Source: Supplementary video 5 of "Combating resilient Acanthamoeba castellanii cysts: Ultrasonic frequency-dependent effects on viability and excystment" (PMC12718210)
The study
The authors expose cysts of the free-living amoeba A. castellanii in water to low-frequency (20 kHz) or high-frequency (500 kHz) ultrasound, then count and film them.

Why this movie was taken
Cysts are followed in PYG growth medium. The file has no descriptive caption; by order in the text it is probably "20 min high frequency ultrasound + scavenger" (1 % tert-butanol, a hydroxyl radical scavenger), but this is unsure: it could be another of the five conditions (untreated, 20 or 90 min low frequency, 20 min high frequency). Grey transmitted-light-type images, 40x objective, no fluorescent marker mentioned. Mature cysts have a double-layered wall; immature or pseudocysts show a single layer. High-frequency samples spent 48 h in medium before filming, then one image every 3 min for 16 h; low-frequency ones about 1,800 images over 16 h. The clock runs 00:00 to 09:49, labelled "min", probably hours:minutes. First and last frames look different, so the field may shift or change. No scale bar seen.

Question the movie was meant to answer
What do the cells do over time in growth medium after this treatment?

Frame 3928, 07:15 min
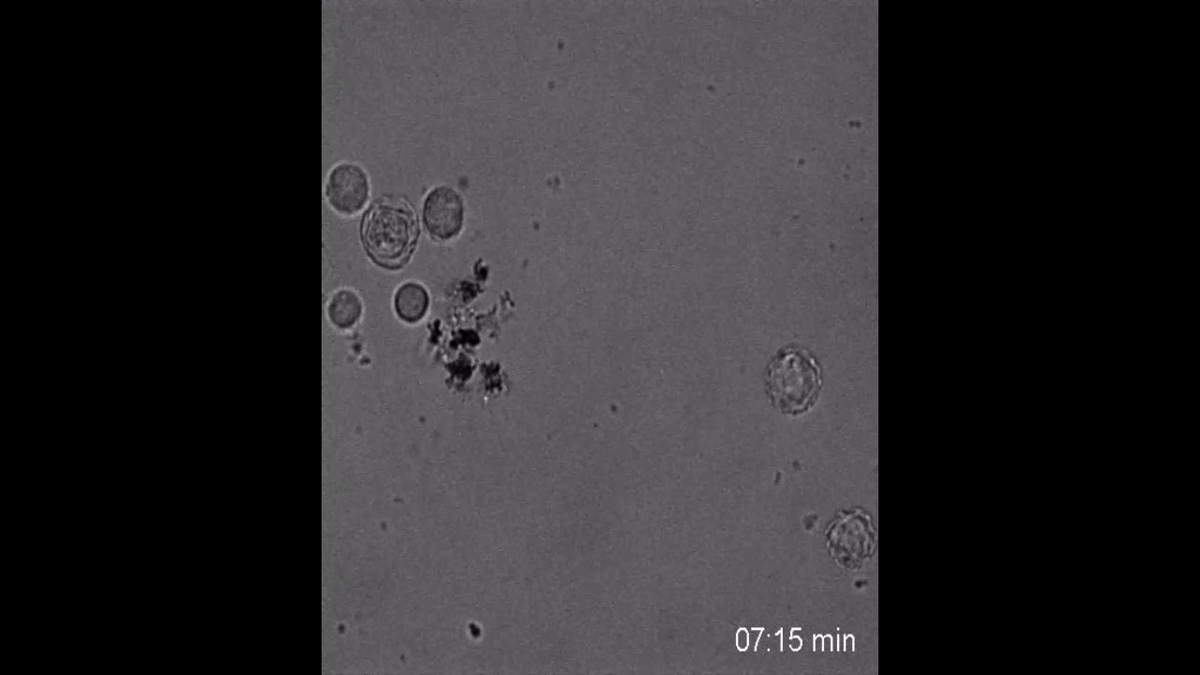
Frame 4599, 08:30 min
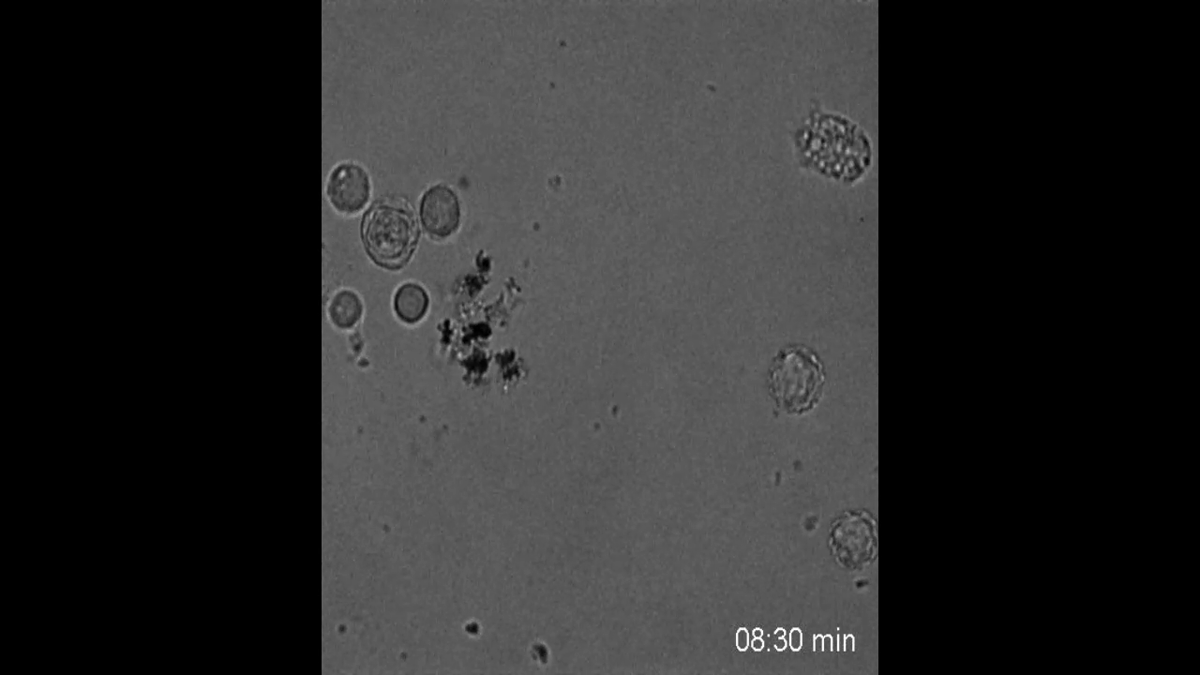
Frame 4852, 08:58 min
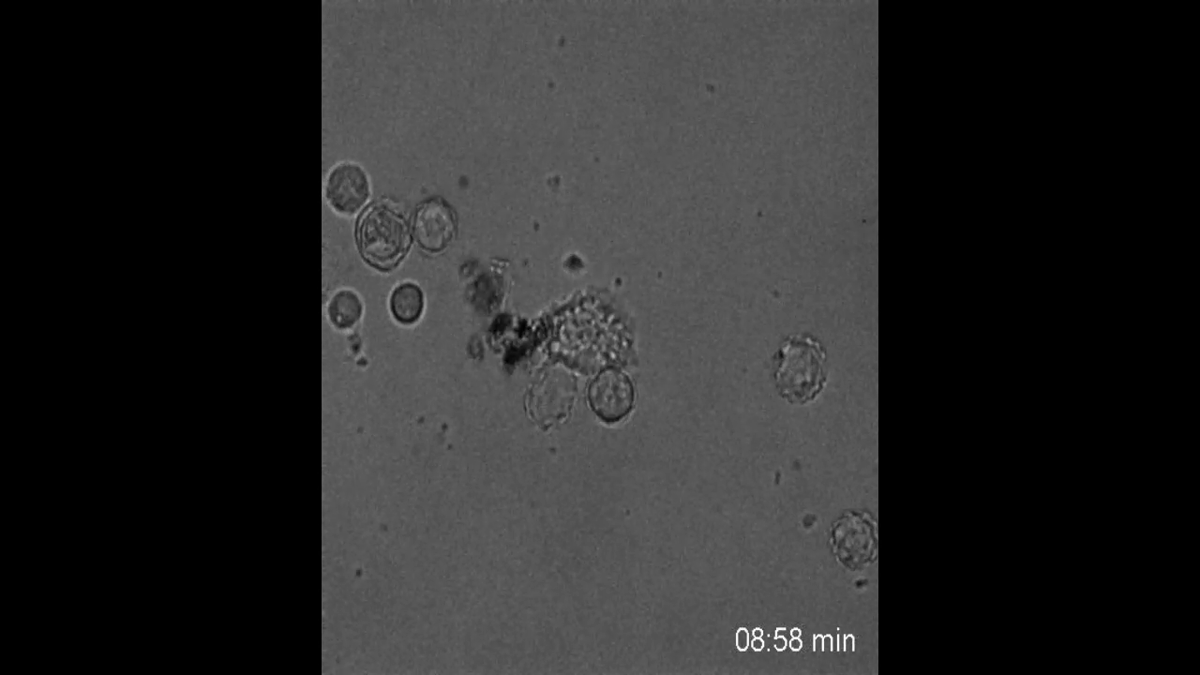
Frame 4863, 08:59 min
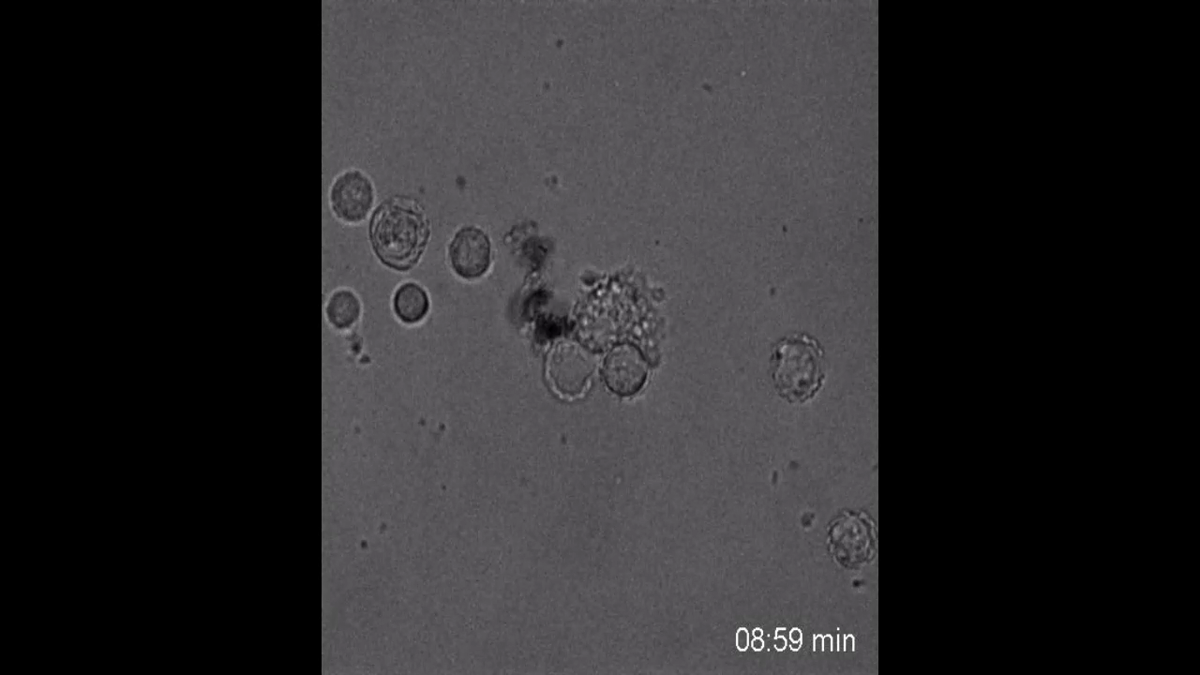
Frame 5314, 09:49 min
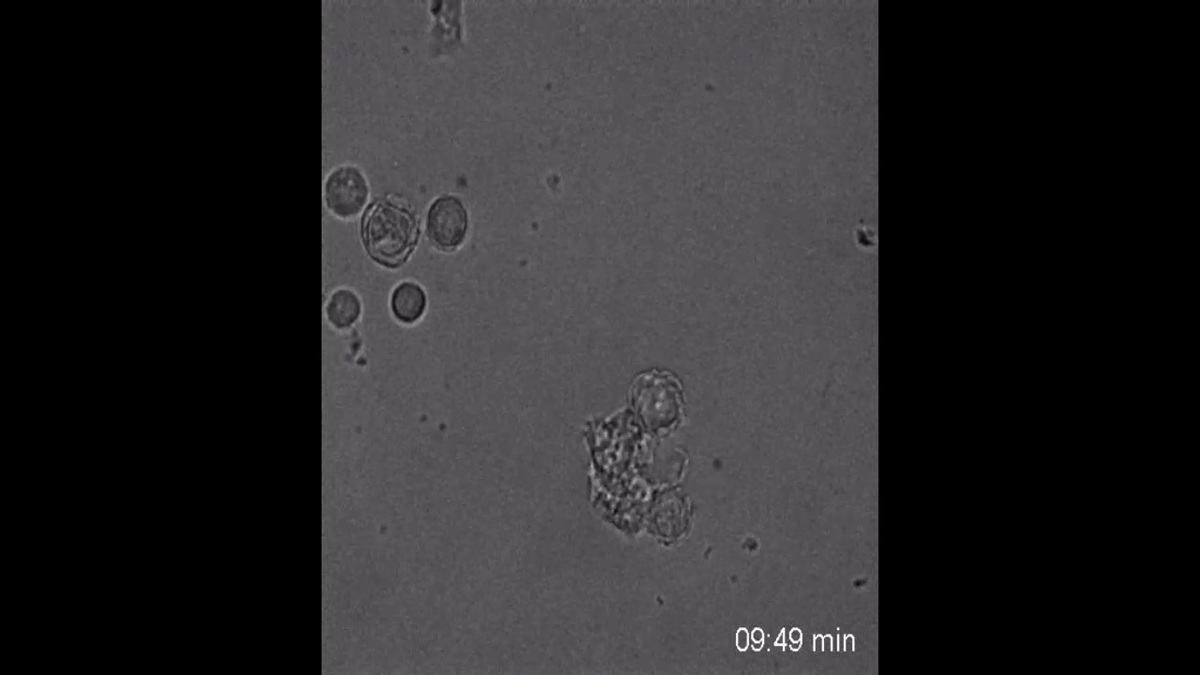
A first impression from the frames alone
A crawling amoeba collects two intact mature cysts and hauls them. Seen: both rumpled cysts stayed near the same places for hours and are still there at frame 5162. By 09:49 both lie against one granular amoeba well inward of those places, beside a pale shell. A dark particle next to the edge cyst's old position did not follow. Both cysts stay closed and outside the cell. Known: Acanthamoeba uses surface adhesion for phagocytosis and crawls by actomyosin traction. Inference: trophozoites can relocate and cluster dormant kin, one of them probably alive (the pulsating cyst). This could be failed phagocytosis, incidental stickiness or dispersal. It also means cyst counts in a fixed field can change without death or excystment.

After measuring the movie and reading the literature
Crawling amoeba hauls sleeping cysts and debris
A crawling amoeba already dragging an empty shell picks up two closed cysts and carries each about three cyst widths in a few minutes; three companion movies show similar hauling, but shells and dirt are hauled too and cysts are dropped, so this looks like general stickiness rather than collection of kin.

Near the end of this movie a granular trophozoite enters from the right with an empty shell already on its flank. It touches the cyst at the right edge (5257), leaves with it, and then its shell meets the mid-field cyst (5275). From 5284 both closed cysts and the shell travel with the cell until the file ends. Read by eye, the two cysts move about 180 and 145 px, roughly three to four cyst widths. Left cysts L1 and L2 and one particle beside the edge cyst's old place stay within 1 px, so drift does not explain it. The observation is confirmed for 2 of 2 cysts touched by one amoeba. Two corrections: two of three free particles in the path were displaced, and the mid cyst had earlier drifted in without a visible carrier and shifted 8.5 px just before visible contact.

It repeats in 3 of 4 other movies: two amoeba visits in mmc1, one in mmc2, one in mmc4. mmc3 showed no crawler in sampled frames and its cysts were static, so it does not test pickup. With this movie that makes five visits that moved cysts, a tally chosen partly because cysts moved and not a rate. Pickup is not automatic: a pair in mmc1 stayed beside a loaded amoeba, and here L3 and the edge cyst stayed during two close passes.

The decisive tests, cysts against size-matched beads, blocked adhesion, and 3D wall imaging, cannot be run on these files. What can be said is that amoebae also carry empty shells and a black clump and drop cysts. Non-selective stickiness plus crawling traction is therefore the economical inference; kin collection is disfavoured but relative preference was not measured. One cyst, L3, is pulled 51 px with no visible body touching it and recoils, which suggests an unseen elastic strand; this is a single case. Viability and engulfment cannot be judged.

The paper's text, both figures and graphical abstract do not report hauling. The nearest opened paper shows Dictyostelium carrying beads by unspecific adhesion in 55 % of collisions. What remains new is the cargo, an amoeba's own cysts and shells; I found no paper on it, though the search covers only titles and abstracts of open papers. The treatment shown is unresolved, so no ultrasound effect is claimed. A practical consequence is that cyst number in a small fixed field can change through amoeba traffic and drift, without death or excystment. This is a new case of a known kind, of modest interest.

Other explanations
1. Cyst-specific (kin) collection or dispersal, about 5 %. For: 2 of 2 cysts touched by this amoeba taken. Against: shells and an inert-looking clump carried the same way, cysts dropped at no evident site. Not excluded: relative preference was not measured.
2. Failed phagocytosis as a contributing cause, about 20 %. For: phagocytosis begins with adhesion (established knowledge). Against: no cup seen; 2D bright field cannot exclude partial engulfment.
3. Invisible strands between cysts, shells and debris as a contributing cause, about 35 %, inferred only. For: L3 moves 51 px from (213,440) to (253,472) at 4861 with a visible gap to the receding clump, then returns to (224,450) by 4879 (n = 1); distant objects in the mmc4 train lift and move (n = 1 visit). Against: no strand seen; the 8.5 px pre-contact shift is not diagnostic because similar steps occurred with no amoeba near.
4. Medium flow or stage shift, below 3 %. For: cysts can drift here without an amoeba (first hour, and mid cyst at 03:30-05:00). Against: L1, L2, p860 fixed while the two cysts keep with the cell.

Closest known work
PMC6364505 (opened), the nearest: Dictyostelium picks up beads on contact by unspecific adhesion in 24 of 44 collisions (55 %), carries them, loses them, moves several small ones at once. Same: contact pickup, multiple cargo, loss, many materials. Left as new: a different amoeba, with its own species' cysts and shells as cargo.
PMC9806144 (opened at selected words): trophozoites aggregate, then encyst; no transport of existing cysts in passages read.
PMC9511172 (opened at selected words): excystment, disappearance of empty walls; no carrying in passages read.
PMC6988830 (opened at selected words): Acanthamoeba motility, mutual adhesion and virus-induced bunches; no cyst cargo in passages read.
PMC11934332 (search opening only): mannose-binding protein adheres to keratinocytes; not tested on cysts here.
From memory only, not found in searches: Acanthamoeba assembling synthetic spheres, and bacterial 'backpacks'. If right, the result is still more ordinary.

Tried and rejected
Drift or splice artefact: rejected, controls fixed. Template tracking of carried cysts failed forward and backward, so end positions are by eye. Edge-cyst silhouette merged with the frame border, discarded. Whole-frame activity detection of all amoeba passes failed: one run printed nothing, one was swamped by noise and marked nearly every frame; so no pickup rate per contact is given. Background-difference in mmc3 peaked at frame 28 and was not used as evidence of a crawler or of its absence. Pre-contact shift as proof of a tether: rejected. My first coarse look at mmc2 missed the hauling; closer sampling found it.

